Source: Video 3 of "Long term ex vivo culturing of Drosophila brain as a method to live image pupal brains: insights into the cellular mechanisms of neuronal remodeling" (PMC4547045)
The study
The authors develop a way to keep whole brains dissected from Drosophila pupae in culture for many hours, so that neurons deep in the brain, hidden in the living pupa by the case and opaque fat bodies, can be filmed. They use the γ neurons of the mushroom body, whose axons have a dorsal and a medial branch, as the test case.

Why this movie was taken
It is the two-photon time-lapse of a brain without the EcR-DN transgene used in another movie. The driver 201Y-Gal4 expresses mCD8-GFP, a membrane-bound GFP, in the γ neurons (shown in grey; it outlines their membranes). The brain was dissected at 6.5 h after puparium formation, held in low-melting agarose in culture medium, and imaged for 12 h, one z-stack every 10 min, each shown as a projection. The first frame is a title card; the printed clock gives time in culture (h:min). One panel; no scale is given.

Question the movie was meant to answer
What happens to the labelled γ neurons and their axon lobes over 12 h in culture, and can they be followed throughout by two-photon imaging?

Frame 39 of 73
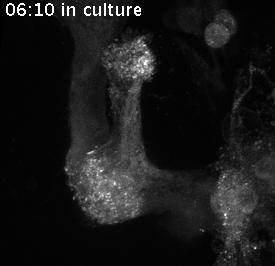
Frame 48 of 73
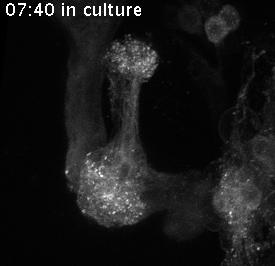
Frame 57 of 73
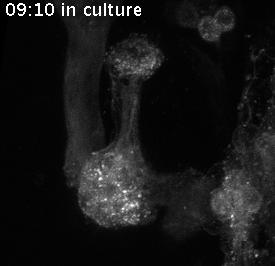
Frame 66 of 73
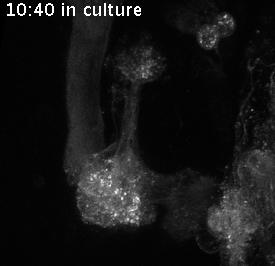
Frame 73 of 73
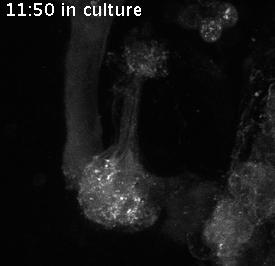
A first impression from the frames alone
Γ axons disappear from the lateral side of the dorsal shaft first, while a medial bundle survives to the end. Seen: between 5:30 and 6:00 the lateral shaft changes from strands to a sparse beaded web, while two or three medial strands still reach the tip at 11:50. My notes record the same side bias in Movie 2, so the tilt of one explant is an unlikely sole cause. Established: γ axons are expected to lose both larval branches. Inference: pruning could advance across the bundle by axon birth order or by where glia first enter, or the survivors could be other 201Y-positive axons.

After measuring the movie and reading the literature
Fly memory-centre axon bundle thins outer side first
When a bundle of fly memory-centre axons is dismantled in the pupa, its outer part thins out hours before a strand just on the midline side of its centre, in three filmed brains, although that strand fades too and the films cannot show whether position is the cause.

First, what is not shown. No test here places axons in depth, dates their birth or sees glia, so the cause of the order is untested, and uneven packing of the bundle remains a serious rival.

During metamorphosis the γ neurons of the fly mushroom body dismantle their larval axon branches. The first reader saw the dorsal bundle go from its lateral side first, leaving a medial bundle. In Movie 3 this is visible: a sparse lateral web by 6 h, strands reaching the tip at the end. Registering frames on the heel, which does not prune, gives half-loss at 2.0 h at the lateral margin and 5.7 h medial of centre. But the outermost medial columns empty earliest of all (0.5-1.5 h), because that margin moves in or is lost. So the survivor is a core medial of centre, not the medial edge. It fades too, to about a fifth, and there is no switch at 5:30-6:00.

The gradient from lateral margin to core appears in 3 of 3 independent pruning brains: 4.0 to 6.2 h (green) and 5.5 to 7.8 h (red) in Movie 5, and 4.6 to 7.1 h in Movie 2. Movie 2 is weak support: it is blurred, its heel is saturated, and the fractions nearly meet by 9 h. The single EcR-DN brain shows no lateral loss. Movie 6 is the same brain as Movie 3, so it adds nothing.

The core bundle in Movie 5 is nearly gone by 10.5 h in green, so I infer that it is mainly late-pruning γ axons. A few thin strands that last to 17 h in Movie 6 and to 25 h in fixed brains are unidentified; 201Y labels α/β core axons in adults.

Against a positional rule: both margins lose signal before the core, and in Movies 2 and 5 the core was the brightest part from the start, as expected if a bundle simply thins toward its thickest part. In Movie 3 columns that start nearly equal still differ by two hours, which favours a real order. The supplement warns of early settling in Z, which could add to the early loss.

The paper has the single-cell counterpart: in Figure 6A a lateral axon fragments before a more medial one in the same bundle, read as differing, possibly cell-autonomous kinetics. Figures 4 and 5 show this preparation without comment on sides. What is left as new is the measured gradient across the labelled bundle in three brains. Published astrocytes surround the whole lobe at 6 h, giving no support to one-sided entry. It is a modest extension of a reported heterogeneity.

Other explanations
1. Packing, or erosion from both margins toward the thickest part of the bundle (about 40%). For: both margins lose signal before the core in all three brains; the last column is the brightest initially in Movies 2 and 5; in Figure 3F the FasII-rich α lobe lies lateral to the remaining green strands, so an asymmetric γ sheath around other axons is plausible. Against: in Movie 3 columns 121-141 start nearly equal (121-140 grey levels) and half-loss still rises from 3.7 to 5.7 h; the medial margin shift can be movement, as in the EcR-DN brain.
2. Survivors are 201Y-positive α/β or other axons (about 7%). For: 201Y labels adult α/β core axons; thin strands remain at 17 h in Movie 6 and in fixed brains at 25 h. Against: the main medial bundle is lost in Movie 5, and in Figure 3F the strands lie beside the α lobe.
3. Bleaching, tilt or focus alone (about 3%). Against: Movie 3's heel stays at 0.81, and three brains agree. But the supplement warns that brains settle in Z in the first few hours, when much of the early loss is measured, so part of it could be movement.
Cause of the order: glial entry and birth order are untested; astrocytes surrounded the whole lobe at 6 h APF in 20 of 20 lobes, which gives no support to one-sided entry.

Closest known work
Nearest: PMC4547045 (opened, the source). Same: asynchronous pruning in one dorsal bundle, lateral axon before medial axon. What is left as new: a measured gradient across the whole labelled bundle, in three brains, with an EcR-DN brain lacking it. PMC3897647 (opened, keyword passages): astrocytes surround and infiltrate the dorsal lobe at 6 h APF; no side order in the passages read. PMC7988174 (opened, keyword passages): Orion draws astrocytes into the γ bundle; 201Y also labels adult α/β core axons; no side order in the passages read. PMC9984194 (opened, keyword passages): the larval vertical lobe is built on γ axons and replaced by lobes on α' and α cores; no side order in the passages read. Seven searches (24-26, 33-35, 39), plus one on 201Y (28), found no title or abstract opening describing this order; the search is limited.

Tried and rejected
Missing and not possible here: 3D reslices, birth-dated clones, a glial marker, intact-pupa controls for side. Counting Movie 6 as a replicate: rejected. A sharp switch at 5:30-6:00: rejected. Permanent sparing of the medial bundle: rejected for Movie 5. My first half-loss times from thirds measured from the medial edge (Movie 3 1.0 vs 4.8 h, Movie 2 4.6 vs 6.2 h, Movie 5 green 2.0 vs 6.0 h, red 4.5 vs 8.2 h) are withdrawn: as the medial edge moved in 14 px in Movies 2 and 3, the lateral window slid off the shaft. They are replaced by heel-registered columns, which give smaller differences and reveal the early-emptying medial margin. Movie 4 gave one early contrary reading (lateral 0.64, medial 0.82 at 1 h), with drift up to 17.5 px. Late Movie 5 green edge tracking (from 13.5 h) failed and was ignored. Movie 5 green also dims in the heel (0.29 by the end).

